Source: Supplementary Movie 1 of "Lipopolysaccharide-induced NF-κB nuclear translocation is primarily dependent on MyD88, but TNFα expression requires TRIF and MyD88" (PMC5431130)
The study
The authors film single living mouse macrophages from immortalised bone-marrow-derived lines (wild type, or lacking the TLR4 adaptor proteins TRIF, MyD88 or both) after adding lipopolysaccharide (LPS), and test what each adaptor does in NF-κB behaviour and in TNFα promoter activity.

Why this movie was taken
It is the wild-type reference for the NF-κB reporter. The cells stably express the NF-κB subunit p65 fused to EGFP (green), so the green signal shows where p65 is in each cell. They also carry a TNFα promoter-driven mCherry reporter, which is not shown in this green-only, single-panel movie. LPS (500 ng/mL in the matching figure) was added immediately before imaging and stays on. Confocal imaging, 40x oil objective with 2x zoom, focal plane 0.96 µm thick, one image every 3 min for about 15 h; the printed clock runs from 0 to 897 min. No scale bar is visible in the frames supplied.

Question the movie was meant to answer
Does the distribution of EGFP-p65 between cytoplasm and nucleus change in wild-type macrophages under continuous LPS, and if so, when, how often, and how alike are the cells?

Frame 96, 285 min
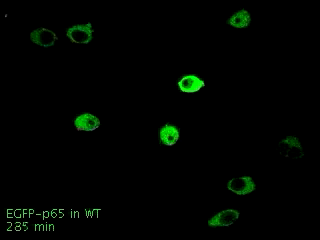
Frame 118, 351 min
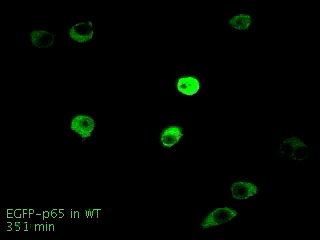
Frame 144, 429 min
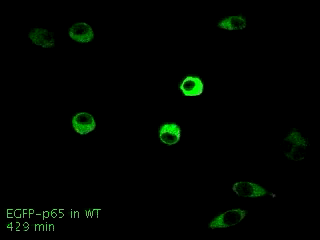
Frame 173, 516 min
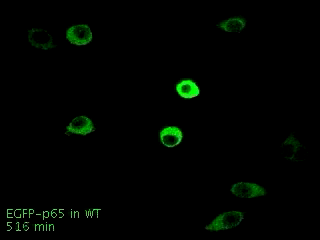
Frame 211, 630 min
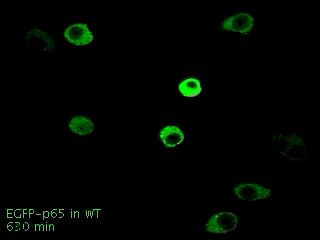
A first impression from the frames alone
A dim cell keeps a regular p65 rhythm for hours after the brightest cells have stopped. Frames, with the notes' full-rate readings: nuclear refills near 252, 330, 420, 504, 597, 681 and 747 min, about 83 min apart. Height falls after about 504 min while spacing hardly changes. The two bright cells lose their large cycles near 390-402 min, and the neighbour a short distance away mostly excludes p65. Inference: period and height look separately controlled, the pulses are set within each cell, and shared medium or contact does not entrain them. Lower p65 load might also let the feedback loop run longer. The last two refills are faint.

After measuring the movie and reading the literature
One macrophage's NF-κB rhythm lasts about twelve hours
Under constant LPS, one dim wild-type macrophage of eight tracked lets the signalling protein p65 into its nucleus about every 82 minutes until 744 minutes; the second-brightest cell stops much earlier, but the brightest keeps pulsing irregularly, so brightness does not explain it and the period is the ordinary NF-κB one.

When macrophages meet LPS, NF-κB enters the nucleus, switches on its own inhibitor and is sent out again, so it can pulse. The first reader proposed that a dim cell keeps a regular rhythm for hours after the brightest cells have stopped.

Half of the comparison fails. Only 1 of the 2 brightest cells stops: the second-brightest, after about 378 min. The brightest has irregular peaks at 462, 516, 588 and 633 min, about as large as the dim cell's, although it is near saturation. The neighbour is not silent but has weak slow entries.

The dim cell's rhythm is real. Its nucleus fills at 252, 330, 417, 504, 597, 675 and 744 min, with an average spacing of 82 min and 11% spread. Three disc sizes and a measure close to the paper's keep all seven peaks. Raw crops show filled and empty nuclei, faint after 600 min. Across the whole window, p is 0.006-0.008, borderline after correcting for eight cells. In the late window, 525-795 min, it is 0.001 and this is 1 of 7 cells below 0.05. Height falls after 504 min while spacing hardly changes.

A focus artefact is unlikely. The same cell's mCherry, in the same disc, does not follow the rhythm, nor does cell area. The red ratio is noisy, so this control is moderate.

The reader's explanations go further than the evidence. The equally dim neighbour has no late rhythm and the brightest cell pulses late, so lower p65 load is not supported as the cause; brightness in one thin section also measures p65 poorly. Cells are out of step, which fits timing inside each cell, but no TNF blockade or entrainment test exists here. IκB was not observed.

In other movies, 1 of 3 MyD88-deficient cells has about 100-min pulses, not significant after correction, and 0 of 5 TRIF-deficient cells passes the test. The double-knockout control could not be measured, so absence there is untested.

The source paper already gives intervals near 90 min, damping and heterogeneity, and credits IκB-IKK feedback. Its traces stop near 450 min, its timings at the third peak, and its wild-type maximum is five peaks, so this cell is not shown. The nearest published case is single fibroblasts with up to 6-7 declining cycles; a robust period near 90 min is also known.

The best reading is an unusually persistent example of a known oscillator, seen in one cell.

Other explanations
1. Section depth, focus or shape change makes the rhythm: about 6%. For: single 0.96 µm plane, cell spreads. Against: mCherry N/C r=0.02, area r=-0.10, similar nuclear outline at peak and trough. The red control is noisy and usable only about 300-750 min.
2. Chance regularity in a cell picked for it: about 6%. For: 1 of 8 cells, corrected whole-window p 0.05-0.06. Against: late-window p 0.003 and 0.001, seven peaks with CV 0.11.
3. Lower p65 load lengthens the rhythm (first reader): about 7%, not supported. Test needed: damping time against total p65 in many cells; not possible here. Against: the brightest cell pulses to 633 min; the equally dim neighbour (mean 43 against 41) has no late rhythm (p=0.68-0.71); the dimmer top-left cell p=0.50, though its trace is unreliable. For: second-brightest stops early. Brightness in one thin section is not total p65.
4. Shared paracrine TNF paces the pulses: about 10%. Test needed: TNF blockade; cannot be run. Against: traces unsynchronised (the focal cell and the second-brightest run at -0.61, and the neighbour and the brightest at +0.49, unexplained). A steady shared drive is not excluded.

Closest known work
Nearest opened: PMC2747007 (passages). GFP-p65 knock-in fibroblasts with TNF: cells range from 1-2 to 6-7 cycles, 79% of 95 oscillate, later peaks decline but remain clear. Same: long trains with falling height and cell-to-cell variation. Differs: fibroblasts, TNF, endogenous tag, median period 2.2 h.
PMC3942427 (opened, passages): over 2000 fibroblasts, period about 90 min independent of TNF dose, heterogeneous damping. Differs: cell type, stimulus.
PMC4798970 (opened, passages): natural period 90 min, mean 4 peaks in 12 h, asynchronous after the first peak, damped oscillator. Differs: fibroblasts, TNF.
PMC2848210 (opened, passages): p65-GFP clonal lines; discusses reporter level and heterogeneous LPS responses. Differs: no macrophages.
PMC5431130 (source, opened): same cells and LPS, similar interval, no late peaks shown.
PMC10203502 (not opened, search text only): p65 and IκBα levels and dynamics.
Left as new: a single LPS-treated macrophage with a train lasting to 744 min, in a cell type described as strongly damped.

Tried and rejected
Two nucleus trackers jumped into cytoplasm and gave false peaks; a convex-hull version fixed the focal cell (overlays). The top-left dim cell's trace stays unreliable and the far-right dim cell was dropped. All DKO and several TKO and MKO traces are contaminated by jumps, divisions or binucleate cells, so their peak counts are unused. In the early window (225-510 min) the rhythm is not unique: the second-brightest cell has 85 min, p=0.001. My earlier suggestion that the paper's 10-frame averaging would erase the late peaks was tested and is wrong. Dependence on brightness was not supported. Seven searches surfaced no single-cell macrophage paper with longer traces; such work may lie outside the index.

